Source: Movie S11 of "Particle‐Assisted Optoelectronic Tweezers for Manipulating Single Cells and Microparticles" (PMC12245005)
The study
The authors work with optoelectronic tweezers (OET), in which a projected light spot on a photoconductive chip under an AC voltage creates a local non-uniform electric field that exerts dielectrophoretic force on objects. They test whether a silver-coated silica (Ag-SiO2) microsphere controlled by the light can serve as an intermediary for handling single cells.

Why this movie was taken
It is a test of indirect handling of human 293T cells in low-conductivity sucrose buffer. Electrical settings were chosen so that cell and microsphere experience the same type of dielectrophoretic force. The light spot is moved by hand. Transmitted-type greyscale view, no fluorescent marker: the bright patch is the projected light, the dark bead in it is the Ag-SiO2 microsphere (about 20 µm), and the small, faint round object is a 293T cell (15-20 µm). Four panels side by side; a coloured line is a tracked path, blue at the start and red at the end. Label "x2.5" is probably playback speed; no clock is printed. Scale bar 50 µm.

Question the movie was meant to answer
How does the cell behave, and what path does it take, as the light spot and microsphere are moved near it?

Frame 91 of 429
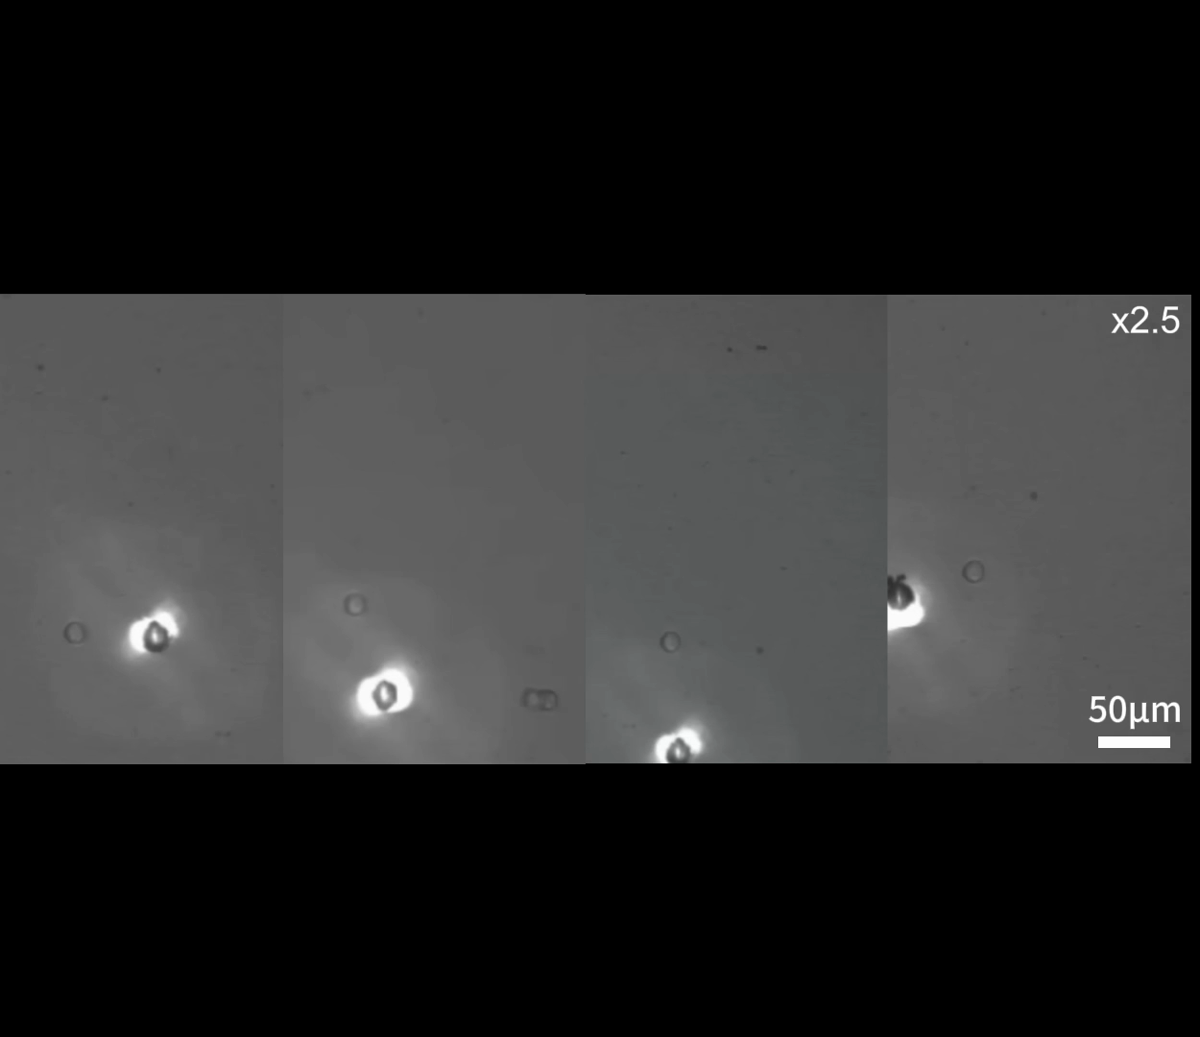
Each panel pairs a suspended human 293T cell with a silver-coated bead held in a light spot. 293T cells normally spread on a surface; once detached, as here, cortical tension rounds them. Their lipid membrane insulates a salty, conductive cytoplasm. In low-conductivity sucrose, which balances osmotic pressure with few ions, an AC field at suitable frequency can couple across the membrane and polarise the interior more than the medium. An intact cell is then drawn toward strong field (positive dielectrophoresis). The opening title gives 10 V peak to peak at 250 kHz, and in the authors' companion movie at that setting bare light does draw a 293T cell in. The metal shell also polarises strongly, so the bead probably experiences the same pull, consistent with its sitting within or at the edge of the light in every panel. The bead also distorts the field around itself, so it could attract the cell at some positions and repel it at others. The experiment asks which influence dominates as light and bead approach, and what path the cell follows.

For now the cells are free: each is round, with a smooth, faint rim and no visible blebs, lying about 50–75 µm from its bead, centre to centre, without contact. That shape suggests intact cells but does not prove viability. A touching pair of cell-like objects lies farther off in the second panel. No tracks are drawn yet, so one frame cannot show whether any cell is already moving.

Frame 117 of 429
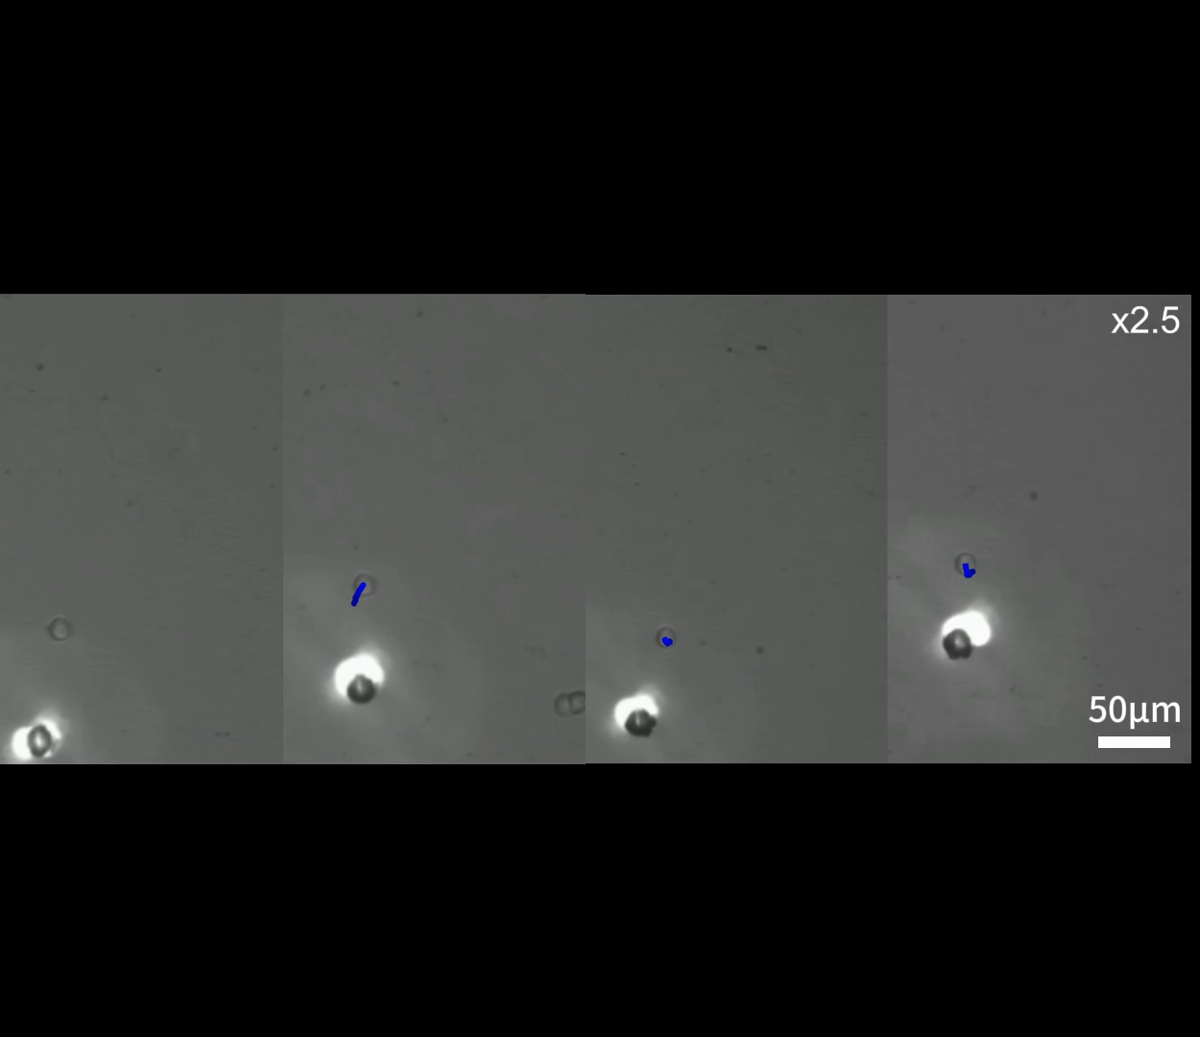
The cells are being pushed away from the light and bead, not drawn in. In the first panel the cell recedes about 11 µm while its bead is still alongside, then nearly stops as the bead is taken past it. The second cell retreats about 15 µm, and the touching pair over 100 µm from the bead slides about 19 µm outward in a different direction, while surface specks stay put. The third cell shifts only a few micrometres; the fourth drifts slightly, then backs off as the bead comes within about 55 µm.

Detached cells cannot crawl like this, so this is passive transport. The fourth bead trails the light through each turn, supporting attraction of the bead. My expectation that the cell would simply be drawn in does not hold at this range. Like-polarised bodies side by side in a vertical field repel, and that fits, but the force fades steeply with distance; the far pair's steady slide may therefore be background drift or light-driven flow. Negative dielectrophoresis of the cells is unlikely, because at this voltage and frequency bare light drew a 293T cell in and only light carrying a bead repelled it (companion movie).

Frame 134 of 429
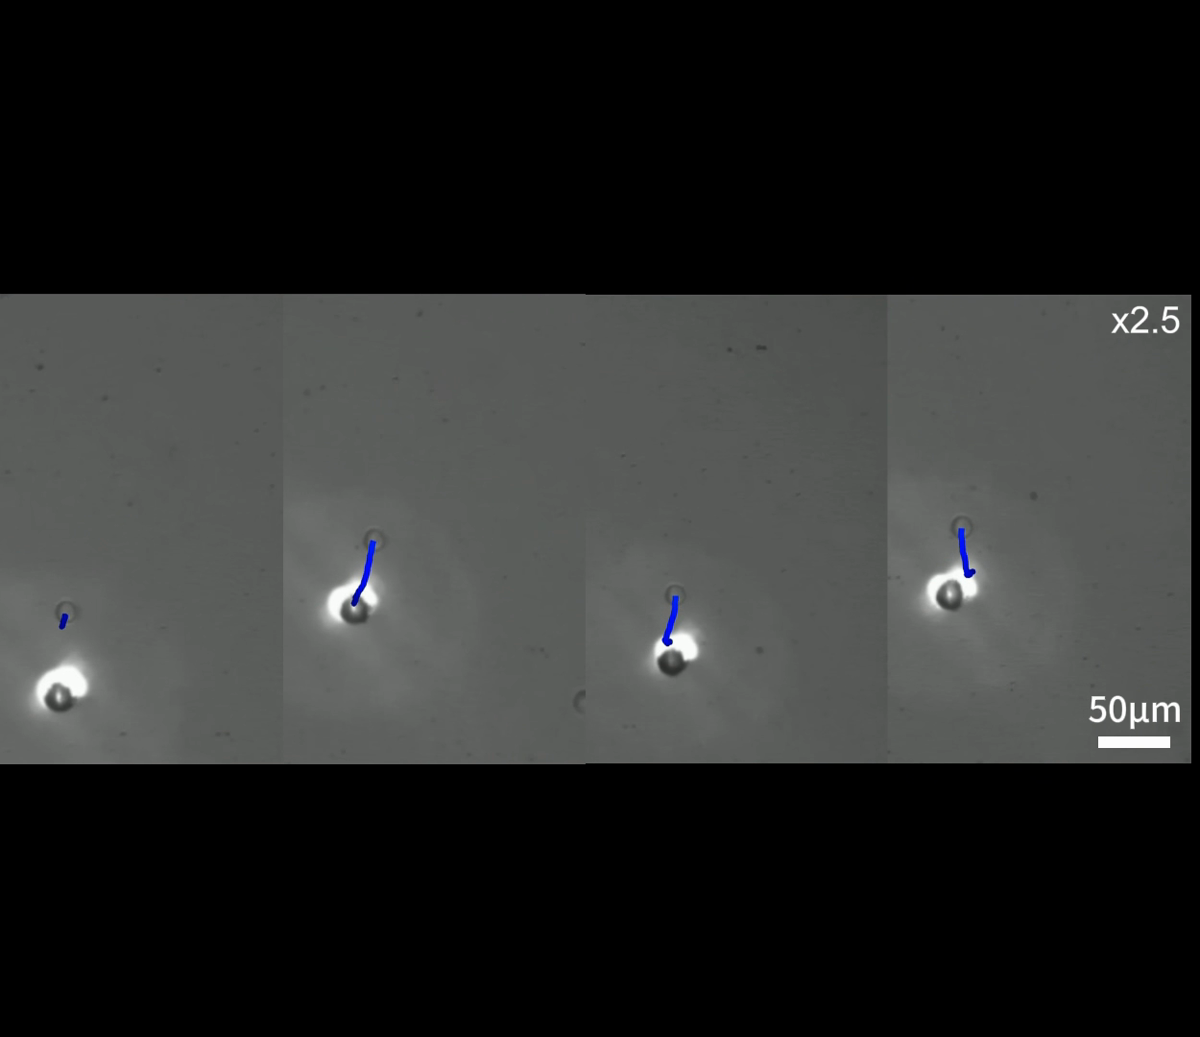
The repulsion now works as steering: each cell is driven ahead of the advancing light and bead without being touched. The second to fourth cells travel about 26–33 µm, and their gaps to the bead narrow to about 47–52 µm, centre to centre. Because a cell this small stops almost as soon as the force does, that gap is probably where the outward push balances viscous drag at the pace of the hand-moved spot.

The first cell shows the range. It stays still while its bead is parked about 80 µm away, then retreats about 12 µm once the bead approaches to around 60 µm. This proximity dependence fits repulsion between like-polarised bodies, although light-driven flow could also strengthen nearby. The distant pair keeps drifting outward even as its bead moves away, which suits background drift better than a push from that bead. All four cells stay round, with no visible deformation.

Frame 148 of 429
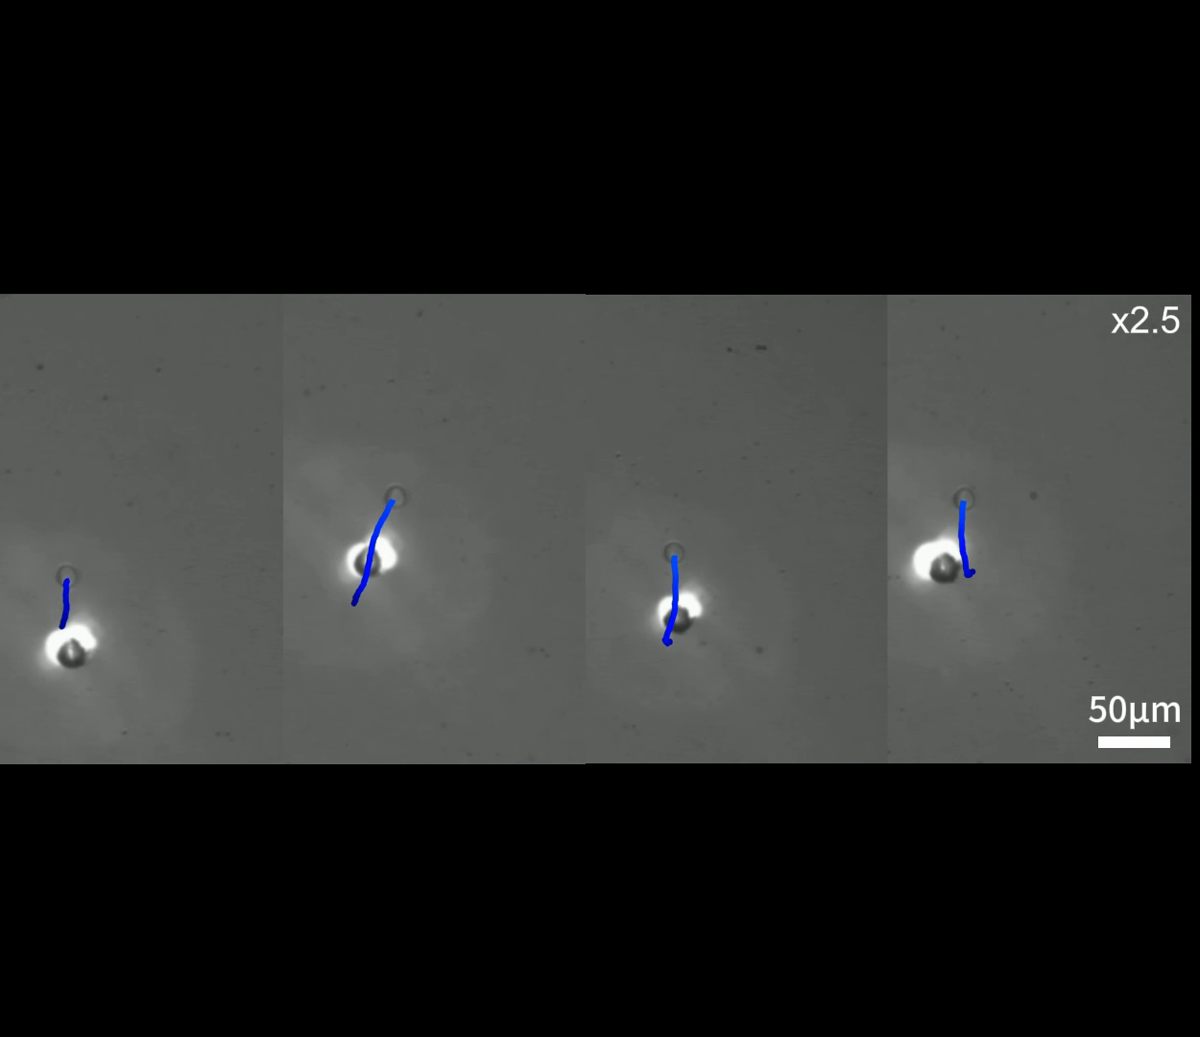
The cells have settled into steady non-contact pushing. The second to fourth cells travel about 33, 30 and 19 µm, yet each stays roughly 47–52 µm from its bead, centre to centre, which supports a moving balance between outward push and viscous drag. The first cell now joins them, retreating about 25 µm as its gap narrows to about 53–56 µm. When its bead pauses briefly, the cell still backs away a few micrometres. A cell has almost no inertia in fluid, so the push must still act at that range.

Bead position also sets heading: the second cell veers sideways, away from a bead lying off to its other side, and the first straightens its course as its bead crosses beneath it. In the fourth panel the light shifts around the bead, but the cell–bead gap barely changes. This hints that the polarised bead is the main repeller, though light-driven flow could add to it. The cells stay round, and the distant pair has left view.

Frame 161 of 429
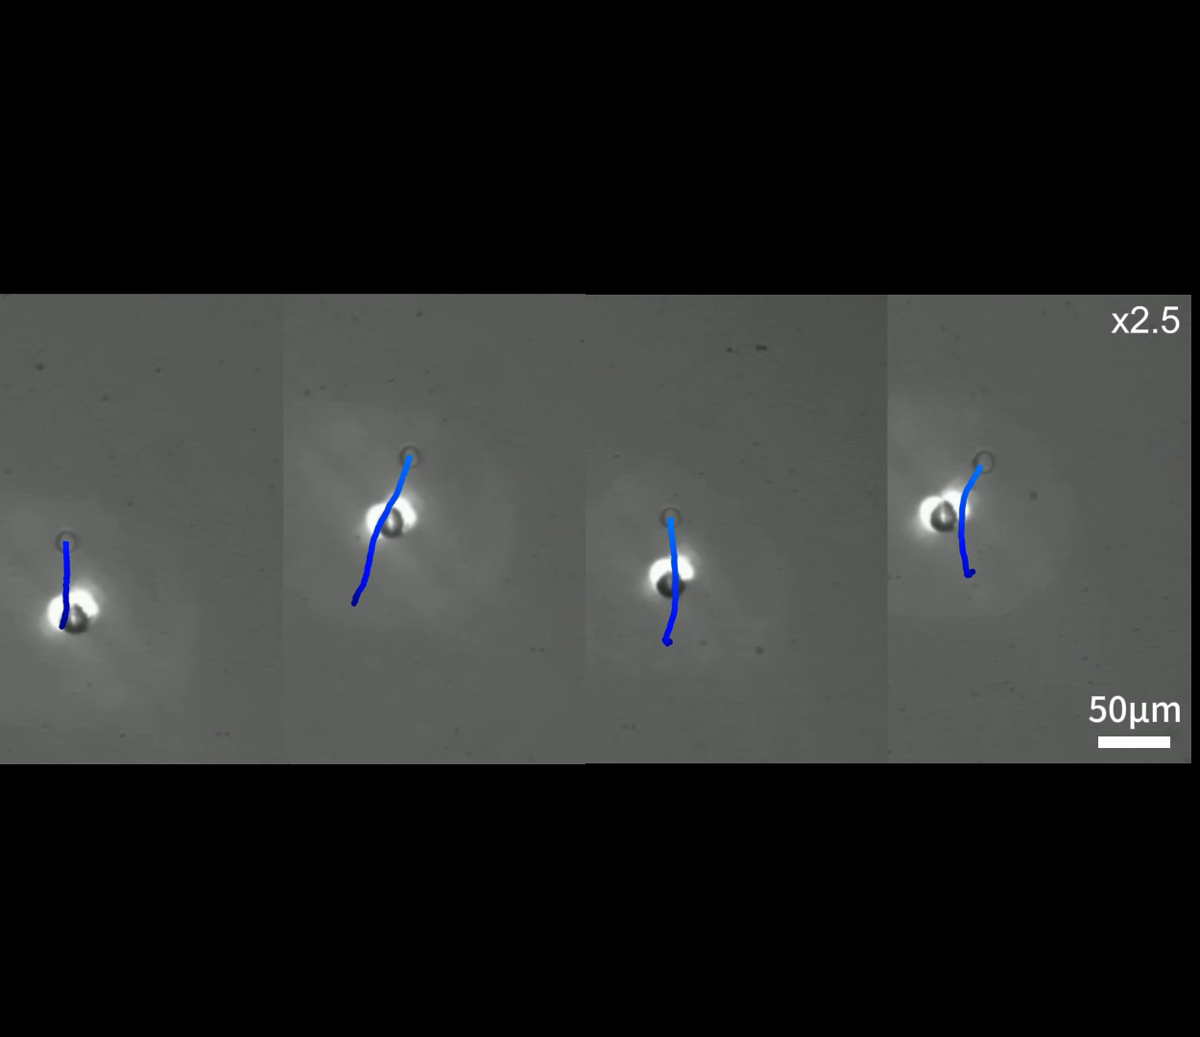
The cells are still being herded without contact, and the fourth now shows that the push can turn a cell. Its bead advances about 37 µm and draws partly alongside, and the cell swings away from it, bending a nearly straight path. The new heading lies close to the line from bead to cell, as expected of a passive, drag-dominated body that follows the local force. The second cell likewise keeps veering from a bead lying off to one side, while the third runs nearly straight ahead of its bead. These three travel about 24–30 µm with gaps of roughly 45–49 µm.

The first cell lags: its bead surges and closes the gap, then slows, and the cell keeps retreating until about 53–56 µm separates them. That recovery resembles a soft repulsion relaxing against viscous drag. The fourth cell's heading lies within about 1° of the line from its bead but about 10° off the line from the light, so dipole repulsion by the bead remains probable, with some light-driven flow not excluded. All four cells stay round.

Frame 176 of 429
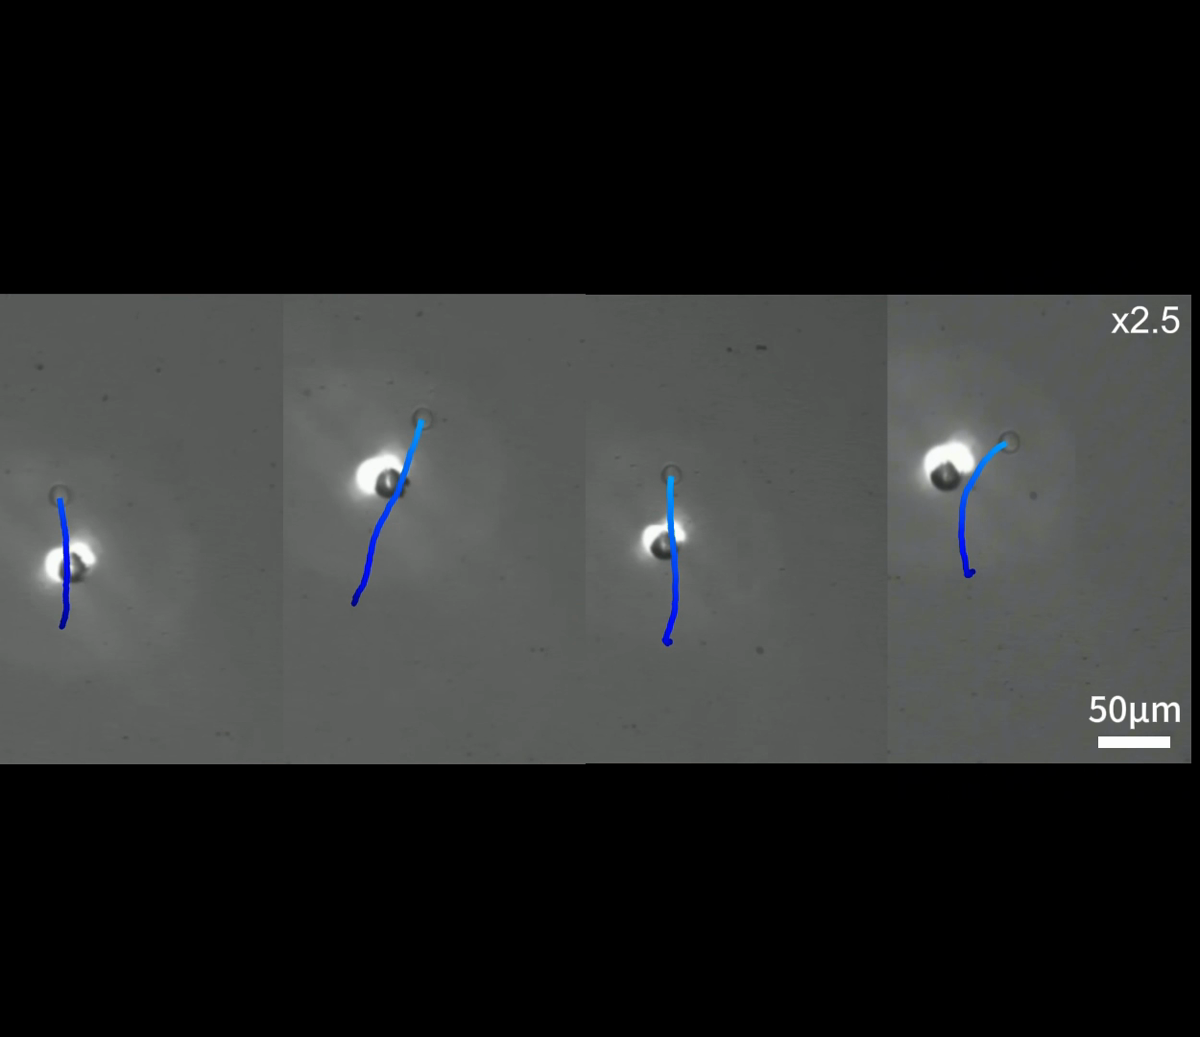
The cells are still being pushed radially outward, and the fourth now shows most clearly that they do not simply copy the bead's motion. Its bead advances almost straight for about 28 µm and comes further alongside, while the cell moves about 22 µm diagonally away, curving its path steadily. This heading follows the rotating bead-to-cell line, which a uniform background current would not readily explain. A flow radiating from the light could still do so.

The other three cells travel about 28–33 µm, and the first bends slightly away from its off-centre bead. All four gaps stay near 48–51 µm, so push and viscous drag remain roughly balanced. Late in the interval the second bead swings about 9 µm sideways after its shifted light, supporting attraction of the bead to the light, but its cell has not visibly changed course yet. Repulsion between like-polarised bodies remains the probable cause. The cells stay round, with no visible deformation.

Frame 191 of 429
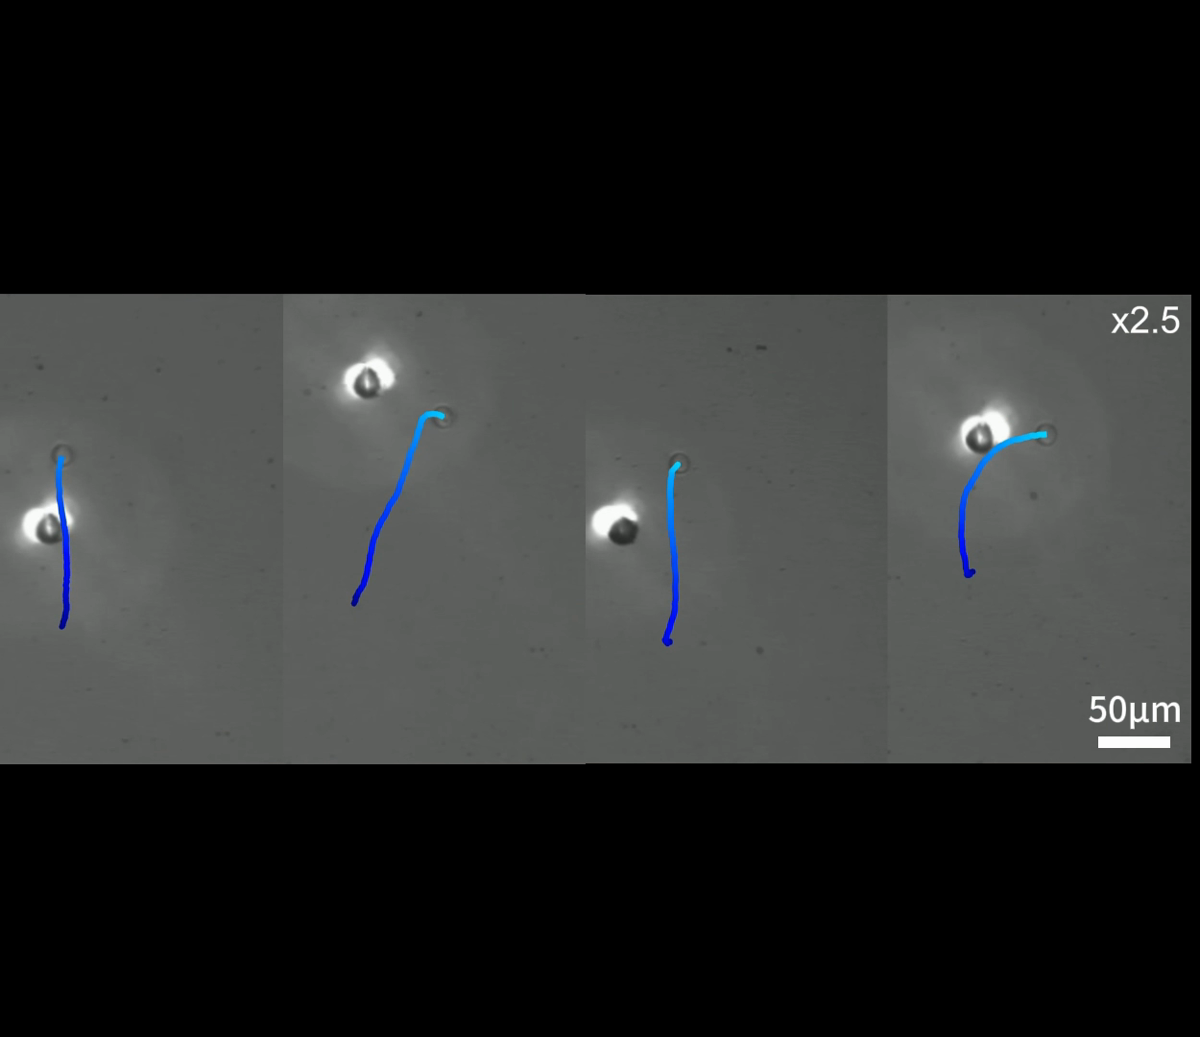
The handling now shifts from pushing to steering: the bead is repositioned around a cell, and the cell takes up the new direction away from it. The second bead is swung wide, then carried past its cell; the cell nearly stops while the bead is about 60 µm away, then turns sharply and travels about 14 µm sideways, ending with a slight dip as the bead moves beyond it. This delayed turn answers the sideways bead movement I noted before. The fourth cell completes roughly a right-angle turn, moving about 25 µm with its bead 45 µm behind. The first advances about 28 µm and bends slightly as its bead crosses to its other side.

The third cell slows to a creep as soon as the light crosses to the far side of its bead and the gap widens from about 51 to 57 µm. The light then slips off, stranding the bead for a few frames, but the cell's creep of roughly half a micrometre per frame hardly changes, either then or after light and bead rejoin at about 60 µm. So loss of the light from the bead did not cause this stall; the wider gap and the light's retreat to the far side probably did. All cells stay round.

